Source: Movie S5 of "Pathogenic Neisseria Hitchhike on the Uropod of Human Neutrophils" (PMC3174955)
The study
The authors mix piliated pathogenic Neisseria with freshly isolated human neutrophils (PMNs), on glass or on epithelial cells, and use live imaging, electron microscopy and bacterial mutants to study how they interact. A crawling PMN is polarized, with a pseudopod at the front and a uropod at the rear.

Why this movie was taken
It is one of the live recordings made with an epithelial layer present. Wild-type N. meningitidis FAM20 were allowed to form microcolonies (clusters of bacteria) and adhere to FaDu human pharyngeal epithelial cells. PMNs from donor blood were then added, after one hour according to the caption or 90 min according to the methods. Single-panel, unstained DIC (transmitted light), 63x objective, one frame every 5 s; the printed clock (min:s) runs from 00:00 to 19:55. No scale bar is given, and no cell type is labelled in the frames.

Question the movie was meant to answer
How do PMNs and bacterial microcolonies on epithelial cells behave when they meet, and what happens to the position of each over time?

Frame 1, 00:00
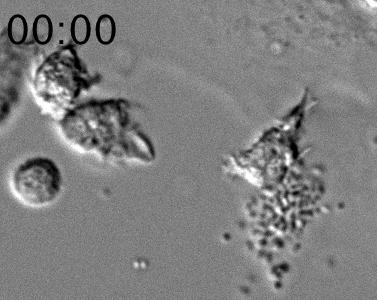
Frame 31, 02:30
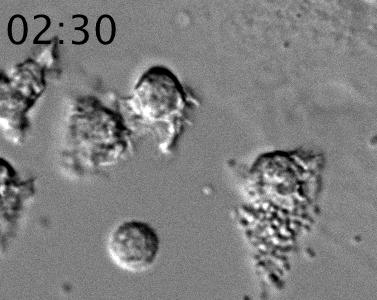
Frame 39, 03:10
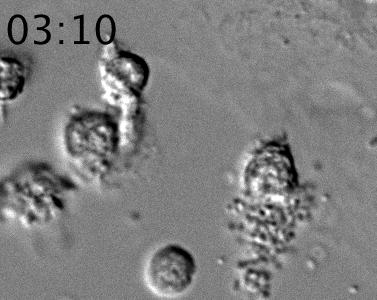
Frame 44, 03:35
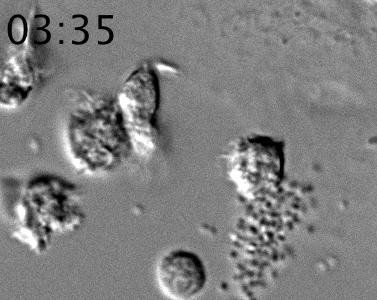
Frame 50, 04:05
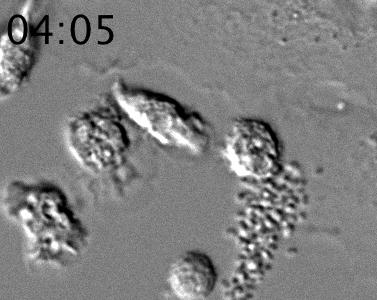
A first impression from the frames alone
Small, unsteady steps add up to net movement of well over one cell width, with the attached end of the microcolony carried along. The step-by-step notes call each advance small or absent. Compared over long intervals with the fixed epithelial marks, the bound neutrophil ends roughly two of its own widths from its 00:00 position by 09:40. Between 10:00 and 19:55 the near-end neutrophil creeps about one and a half to two widths away from the far-end pair, which stays almost in place. Near-end cocci are displaced by more than one width in each half. These are rough readings from the contact sheets. The direction is consistent even though spikes and fronts keep reversing, so transport may be a slow ratchet that only long time windows reveal. This makes the summary's 'short and weak' towing incomplete. The flow-like swing at 05:35-05:40 accounts for some of the first-half colony movement, and identity across the 09:55-10:00 jump is not secure.

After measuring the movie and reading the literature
A neutrophil slowly tows part of a bacterial cluster
In this one recording, a white blood cell holding a clump of meningococci moves about two of its own widths in each ten-minute half and the attached end of the clump goes with it, which the original paper already shows and says.

Three tests the claim needs could not be completed. Flow in the second half is unmeasured, because the free-particle method also missed a flow pulse that is plain to see in the first half. Coupling of cell and bacterial velocities is unmeasured, because the cocci change appearance too fast to match. Force cannot be read from this kind of image. What follows concerns one colony and probably one neutrophil.

That neutrophil does move. In the first half its centre shifts 111 px, or 104 px after correction for creep of an epithelial mark; it is about 55 px wide. In the second half the near-end cell shifts 107 px (116 px corrected). Near cocci move about 105 and 80 px. These are hand readings; the front of a texture outline agrees (120 and 106 px) but depends partly on them. Automatic patch flow agrees only in general direction and conflicts with the hand reading during the first 3.5 min.

Drift is too small to explain this. A loose cell rolls the opposite way in the first half, and the one unbound neighbour tracked ends 19 px from its start. The first reader was right that a flow pulse at f68-69 swings the far colony.

The movement is uneven: 4 px net in 3.5 min, then 16-24 px/min. A stall followed by crawling fits better than a ratchet. In the second half only 1 of 4 neutrophils touching the colony leaves it, and the far pair is not entirely still. Between f120 and f121 footage is probably missing, so identity across it is not proven.

Of two other epithelial movies, S6 repeats the behaviour, with most of the colony left behind, and S4 does not; the authors present S4 as the trapped outcome.

The source paper says this already. Its text, the Movie S5 caption and Fig 8B describe removal and transport of the colony, and the Discussion calls the immobilization transient. Fig 9C even draws a remnant left on the epithelium, so partial removal is not new either. What remains is a measured time course for one cell, the break in the movie, and a '12 min' label in Fig 8B that does not fit the movie clock. The nearest other paper I opened, PMC8316345, shows detachment by internalisation, not towing. I score this low.

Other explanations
Stage or epithelial drift: 8-18 px per half against 107-111 px; about 1%. Medium flow: moves the distal colony at f68-69, but the rolling cell goes the other way in half 1; untested in half 2, about 7% there. Slow ratchet as a process distinct from ordinary crawling: about 8%; no measurement favours it. Bacterial pilus retraction as main driver: about 4%; not visible, and the PMN moves away from the colony mass. Neighbouring PMNs loosening the colony: possible contributor in half 2, where three other PMNs touch it; the paper also suggests cooperation; not separable.

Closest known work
PMC3174955 (opened): same movie, same claim. Left over: the displacement numbers and the stall-then-move time course for one cell. PMC8316345 (opened by passages): neutrophils crawl toward adherent meningococcal aggregates in human vessels in mice and detach bacteria by internalising them; differs because it is not towing of an external chain. Other hits were seen as abstracts only.

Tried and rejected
Whole-region registration over long gaps (NCC 0.15-0.3), replaced by stepwise ring tracking. Patch-flow and interpolated-anchor sign-flip p values (contaminated or serially correlated). Velocity cross-correlation (too few good cocci matches). Free-particle flow by pair displacement (failed positive control). Automatic S4 tracking (lost the cell). My earlier statement that the paper does not convey partial removal is withdrawn after opening Fig 9.

